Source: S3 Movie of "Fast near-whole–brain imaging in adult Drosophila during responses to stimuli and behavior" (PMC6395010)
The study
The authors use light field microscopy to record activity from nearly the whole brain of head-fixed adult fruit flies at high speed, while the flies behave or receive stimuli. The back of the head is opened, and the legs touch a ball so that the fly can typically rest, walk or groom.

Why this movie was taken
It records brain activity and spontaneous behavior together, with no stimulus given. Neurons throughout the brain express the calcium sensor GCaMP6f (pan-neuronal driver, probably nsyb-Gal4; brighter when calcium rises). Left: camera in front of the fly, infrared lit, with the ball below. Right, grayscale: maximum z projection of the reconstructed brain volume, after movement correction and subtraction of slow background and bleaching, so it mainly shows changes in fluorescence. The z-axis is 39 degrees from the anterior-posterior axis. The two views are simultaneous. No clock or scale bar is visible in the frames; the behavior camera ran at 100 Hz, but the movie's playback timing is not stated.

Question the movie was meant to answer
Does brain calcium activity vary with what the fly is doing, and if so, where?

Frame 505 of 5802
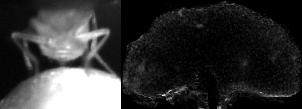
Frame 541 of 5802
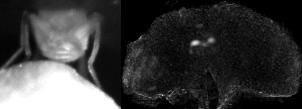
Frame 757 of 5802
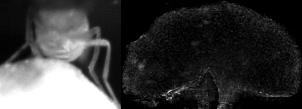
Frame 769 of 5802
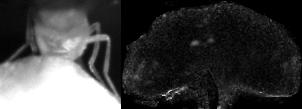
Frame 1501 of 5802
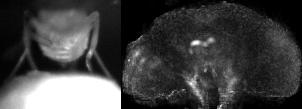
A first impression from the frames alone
The dorsal midline patch appears to be two distinct ensembles, each an edge spot plus a deeper spot. Seen: the notes treat dorsal signals as one patch, but by eye two arrangements recur at fixed places. One pairs a midline edge patch with a small spot just beneath it (2153, 2650, 2816, 3147, 3229, 4637, 4803). The other pairs an edge point further to one side with an elongated, lower spot (497, 2965, 2981, 5300; its inner spot is also visible at 541 and 5134). Each appears without the other in several frames. An inner spot brightening together with the edge is hard to explain as edge motion alone. Neither follows leg movement closely. Inference: two sets of dorsal neurons with slow independent bursts. The pars intercerebralis, which holds neurosecretory cells, lies in this region, so slow peptidergic activity is possible.

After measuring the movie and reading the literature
Two separate midline-dorsal brain signals in one fly
In one head-fixed fly, two neighbouring patches near the top of the brain brighten independently of each other: one has the L shape of a mushroom body on one side, and the other is a midline set of spots whose identity is not known.

What cannot be tested here comes first. The movie is a projection, so no spot can be placed in depth; no driver names the cells; and there is no fluorescent-protein control for these spots. Cell identities below are inferred, from one fly.

The observation holds. Both arrangements are plain at the named frames [2]. Within each, edge and inner brightness rise together (r=0.75 and 0.81); between them there is no significant relation (pooled -0.14, p=0.16) [21]. The pairing holds in both halves of the movie [33]. Decomposition without seeds gave the two as separate components [21]. The spots hold position to about half a pixel during activity [33] and control edge strips do not follow them [3], so brain motion does not explain the four main spots. Ensemble 1 has 19 high epochs and ensemble 2 has 14 [21].

They are probably not two versions of one thing. The left ensemble is a continuous L [3,21]. Fig 2A, probably this fly, shows the chain below to be bridge-shaped and posterior [17]. In S5 the mushroom-body lobes lie above the bridge with similar spacing [24], and one-hemisphere L maps appear in 2 of 5 other movies, perhaps of one fly [23,34]. A mushroom-body element is the likely answer, a class the source already describes [22]. This ensemble is not behaviour-free: it covaries with the bridge (r=0.42), and at its onsets chain and leg motion rise [21,39].

The other ensemble lies on the midline, away from the expected right lobe, whose site is uncorrelated with it [39]. It covaries with a spot beside the oesophagus at (221,67) and a streak on the rim, above all 400 random places [33,39]. That pattern would suit a pars intercerebralis pathway, and the same group's later paper lists a 'PI-PRW' component [38]. Several facts weaken it. It was found in 0 of 5 other movies [23,34]. The oesophageal signals dip during walking, partly through background subtraction, and the rim streak could be motion [33,39]. The edge lags its inner spot, as cell bodies might, but (221,67) lags too and the lag is one sampling step [39]. A central-complex or superior-protocerebral neuron is nearly as likely. Peptidergic identity is untested.

So the first reader was right that there are two ensembles and that one is not tied to leg movement, and probably wrong to group both as neurosecretory. Both proposed identities are known component types [22,38]; what is left is their independence in a single fly. S8 and S9 Figs, which may average this fly, were not viewed. The deciding step is to register the two components in the deposited volume to an atlas.

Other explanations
1. One structure displaced by brain motion: against, stable centroids, independent time courses, flat control edges [3,33]. About 2%.
2. Edge and deeper spots unrelated: against, r=0.75 and 0.81 in both halves [21,33]. About 1%.
3. The two ensembles are left and right copies of one structure: the expected right lobe site (226,8) is uncorrelated with both (-0.08, -0.09) [39]; ensemble 1 is on the midline and has no L. About 10%.
4. Nodulus plus opposite bridge half, as in the voltage data of Fig 8 [4]: against, the chain, not the edge, is the bridge [17], and alternation is not significant [21]. About 5%.
5. Ensemble 1 is a central-complex or superior-medial-protocerebrum neuron: fits the inner spot's position; the oesophageal sites argue against, but these are the weaker part. About 35%.
6. Ensemble 1 is midline gut, vessel or muscle movement: smooth, compact bumps argue against; the rim site and missing GFP control leave it open. About 10%.

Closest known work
PMC10168698 (Aimon 2023; opened, passages only [38]): nearest. Same method; its component table lists KCab, KCapbp, PI and 'PI-PRW, pars intercerebralis connected to Prow' in pan-neuronal flies, so both proposed identities are already known component types. Left as new: only that in one fly the two are independent in time, and that the midline one is unrelated to leg motion; I did not see that in the passages read.
PMC6395010 (source, opened, passages): the same classes, without this pair or its timing.
PMC11778929 (opened, passages [37]): patch recordings; DH44 cells of the pars intercerebralis fire in bursts (0.2-3 Hz), more so than insulin cells. No whole-brain view.
PMC11384003 (not opened, search abstract only [30]): connectome of neurosecretory cells.

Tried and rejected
Nodulus/bridge switching seen in calcium: rejected from Fig 2A anatomy [17]. Alternation of the two ensembles: not significant [21]. Walking link of ensemble 1's main spots: none found, though (221,67) is negatively related [21,33]. Motion as cause of the main four spots: rejected [3,33]. Reading the edge lag as cell body v neurite: dropped, because (221,67) lags too and the lag equals one sampling step [39]. Times in seconds: not possible without a clock.

